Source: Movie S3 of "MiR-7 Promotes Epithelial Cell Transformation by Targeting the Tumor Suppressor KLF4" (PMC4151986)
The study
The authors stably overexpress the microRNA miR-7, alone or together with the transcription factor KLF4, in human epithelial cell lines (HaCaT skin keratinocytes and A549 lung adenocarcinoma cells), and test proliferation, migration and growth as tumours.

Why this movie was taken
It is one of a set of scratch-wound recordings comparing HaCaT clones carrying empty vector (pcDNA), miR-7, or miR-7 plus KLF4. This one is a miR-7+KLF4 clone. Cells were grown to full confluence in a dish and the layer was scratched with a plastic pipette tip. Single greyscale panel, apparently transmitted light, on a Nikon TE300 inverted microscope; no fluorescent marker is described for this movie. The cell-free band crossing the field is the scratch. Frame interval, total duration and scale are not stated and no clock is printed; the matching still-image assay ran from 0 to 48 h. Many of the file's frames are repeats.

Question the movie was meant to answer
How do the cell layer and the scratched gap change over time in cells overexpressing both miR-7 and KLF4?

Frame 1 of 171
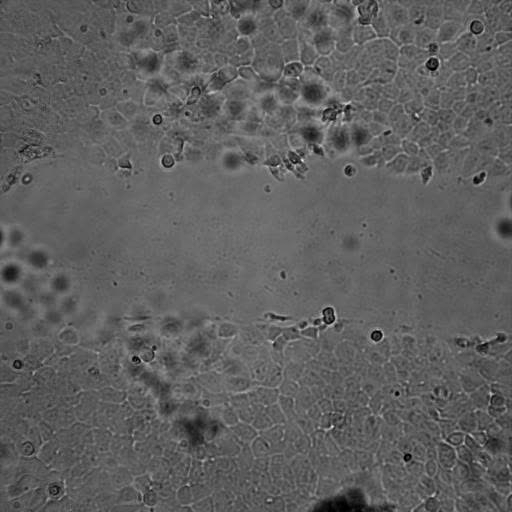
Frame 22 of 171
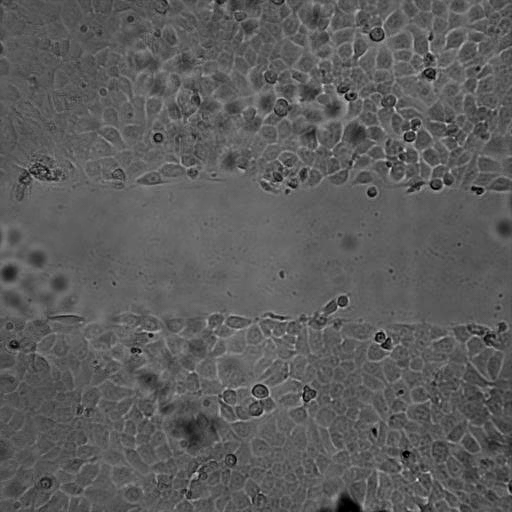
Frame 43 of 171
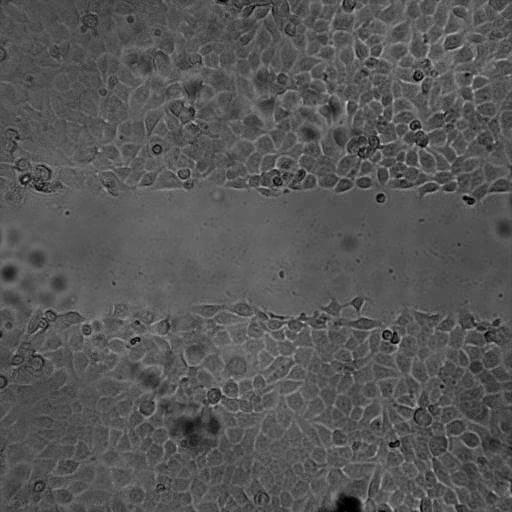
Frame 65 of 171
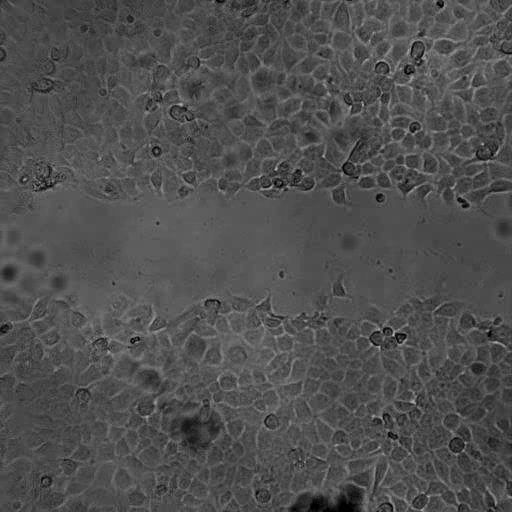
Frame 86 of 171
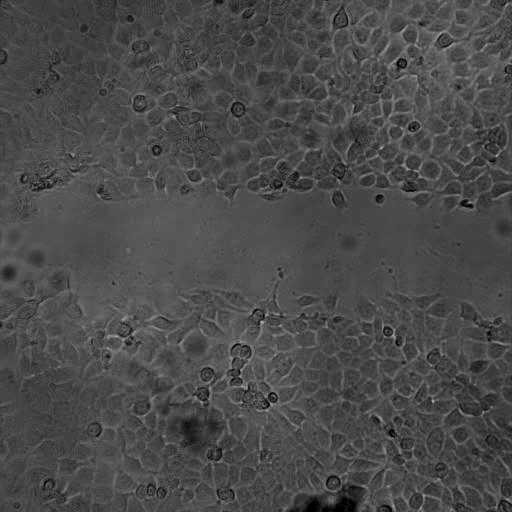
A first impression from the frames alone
Passive bodies suggest the upper sheet slides as a unit early and then locks, while the lower front grows past its original edge. Seen: several compact bodies within the upper sheet shift toward the gap early and then hold nearly the same place. One well behind the margin stops by about frame 38. Another, nearer the front, stops by about frame 22 to 34. A round body at the upper margin is carried or pushed into the gap until about frame 29, then stays put for the rest of the movie with the margin just behind it. At the lower margin, a dark body and the line of torn fragments stay almost fixed throughout while living cells end up well beyond them. Inference: early upper advance was probably bulk translation or elastic relaxation of a coupled sheet that then jammed. The lower front probably advanced by cells spreading and crawling past fixed debris. The notes infer this difference from cell shape; the bodies give a partly independent readout and suggest one clone closes its two edges by different mechanics. The main doubt is whether each body is fixed to cells or to the dish.

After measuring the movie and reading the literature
Both wound edges surge early, then slow
In this one scratch-wound movie, skin cells on both sides of the gap move in together at first and then slow sharply, and the "two different mechanics" idea comes largely from comparing debris carried by cells on one side with debris stuck to the dish on the other.

Untested first: why the sheets slow, and whether KLF4 is responsible, cannot be settled from one movie with no clock.

A confluent layer of HaCaT skin cells carrying miR-7 and KLF4 was scratched and filmed. The first reader used compact bodies as passive markers and concluded that the upper sheet slides as a unit and locks, while the lower front grows past its old edge. The body movements are mostly real; the two-mechanism conclusion is not supported.

The file holds 40 distinct images. Trackable specks on bare substrate barely move and gap correlation gives no motion, so drift is excluded. Body A travels 29 px toward the gap and stops near frame 35-39; a deeper one stops near frame 26. The fragment row at the lower edge stays within half a pixel while trackable, and cells end up beyond it. The body at the upper margin slips sideways and then sticks ahead of the cells, so it is a poor marker.

Measuring the cells changes the picture. Speed falls from the first 8 intervals to the later ones in 9 of 9 strips of the upper sheet and 9 of 9 of the lower, at least halving in 9 and 8. The lower sheet moves in bulk from the start at about 80% of upper speed. The upper sheet is not rigid: early displacement rises from 6 px far back to 19 px near the edge, and cells go on another 5.5-13 px after frame 39. Both interior upper bodies move with their neighbours; both lower markers do not. They therefore cannot be compared as readouts of mechanics.

Evidence on the other side: the upper edge gains most ground early in 10 of 12 bins, the lower edge late in 10 of 12. Fragments may hold the lower edge back: two central fragment bins gain nothing early while three fragment-free bins on the right gain 13-28 px. One fragment bin at the far right gains 15 px, against this.

Elastic recoil is unlikely, since a cut tensed sheet retracts from the wound (PMC3167843). Graded speed and slowing with crowding are familiar (PMC5990758).

No other movie shows halving in most strips of both sheets (0 of 4), though one A549 sheet comes close with 5 of 9. The source paper reports total closure only in the passages and figures examined.

Verdict: ordinary collective migration with a clear, unexplained slow-down in both sheets.

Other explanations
1. Upper sheet slides as one unit then jams, lower edge only crawls past debris (first reader), about 8%. For: A and B stop near f26-39; margin timing differs (10/12 bins each). Against: lower sheet slows in 9/9 strips and moves in bulk early; upper shift is graded about 3-fold; upper cells advance 5.5-13 px after f39, and cells flanking A 5.4 px by f103 while A does not, which partly meets the stated refutation.
2. Passive relaxation into the gap, about 7%. For: fastest at the first image, then decays. Against: a cut sheet under tension retracts away from the wound (PMC3167843). Release of a compressed sheet is not excluded.
3. Stage drift, focus or repeats, <3%: still substrate, opposite motion of the two sheets.
4. Fragments hold back the lower margin locally, about 35% as a contributor: 2 of 2 central fragment bins stall early, but the right-hand fragment bin does not.
5. Culture or imaging deterioration drives slowing, about 25% as a contributor: brightness falls 95 to 61; rounded, dividing-looking cells persist late, which is against general death. Not testable.

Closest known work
Nearest opened: PMC5990758 (passages), MDCK sheets: speed falls with distance from the front (cited work), and proliferation raises density, leading to jamming and slowing. Same: graded speed, slowing. Differs: barrier release, cell type, no debris. 
PMC3167843 (passages): PIV of wounded sheet; cutting causes retraction away from the wound over many cells. Differs in direction. 
PMC7723264 (opening only): keratinocytes bypass immobile hair follicles in vivo. 
PMC6131553 (opening only): burst of coordinated keratinocyte locomotion without a wound. 
PMC4151986 (source): total area only. 
Left as new: only the time course in this one miR-7+KLF4 HaCaT movie and the cells passing a dish-bound fragment row.

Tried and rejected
Margin segmentation failed in the other HaCaT movies; fixed rows outside the initial gap used there. In the main movie it errs in some left bins. Tracker for body C failed at f5-f13, replaced by crops; B's track jumps sideways. Three of five substrate specks lost or overrun. First A549 step left out of the early window because of a large frame change. Idea that slowing is unique to this movie: weakened, since A549 pcDNA lower sheet halves in 5/9 strips. Nuclei not tracked singly. Seven title/abstract searches found no report of this pattern.

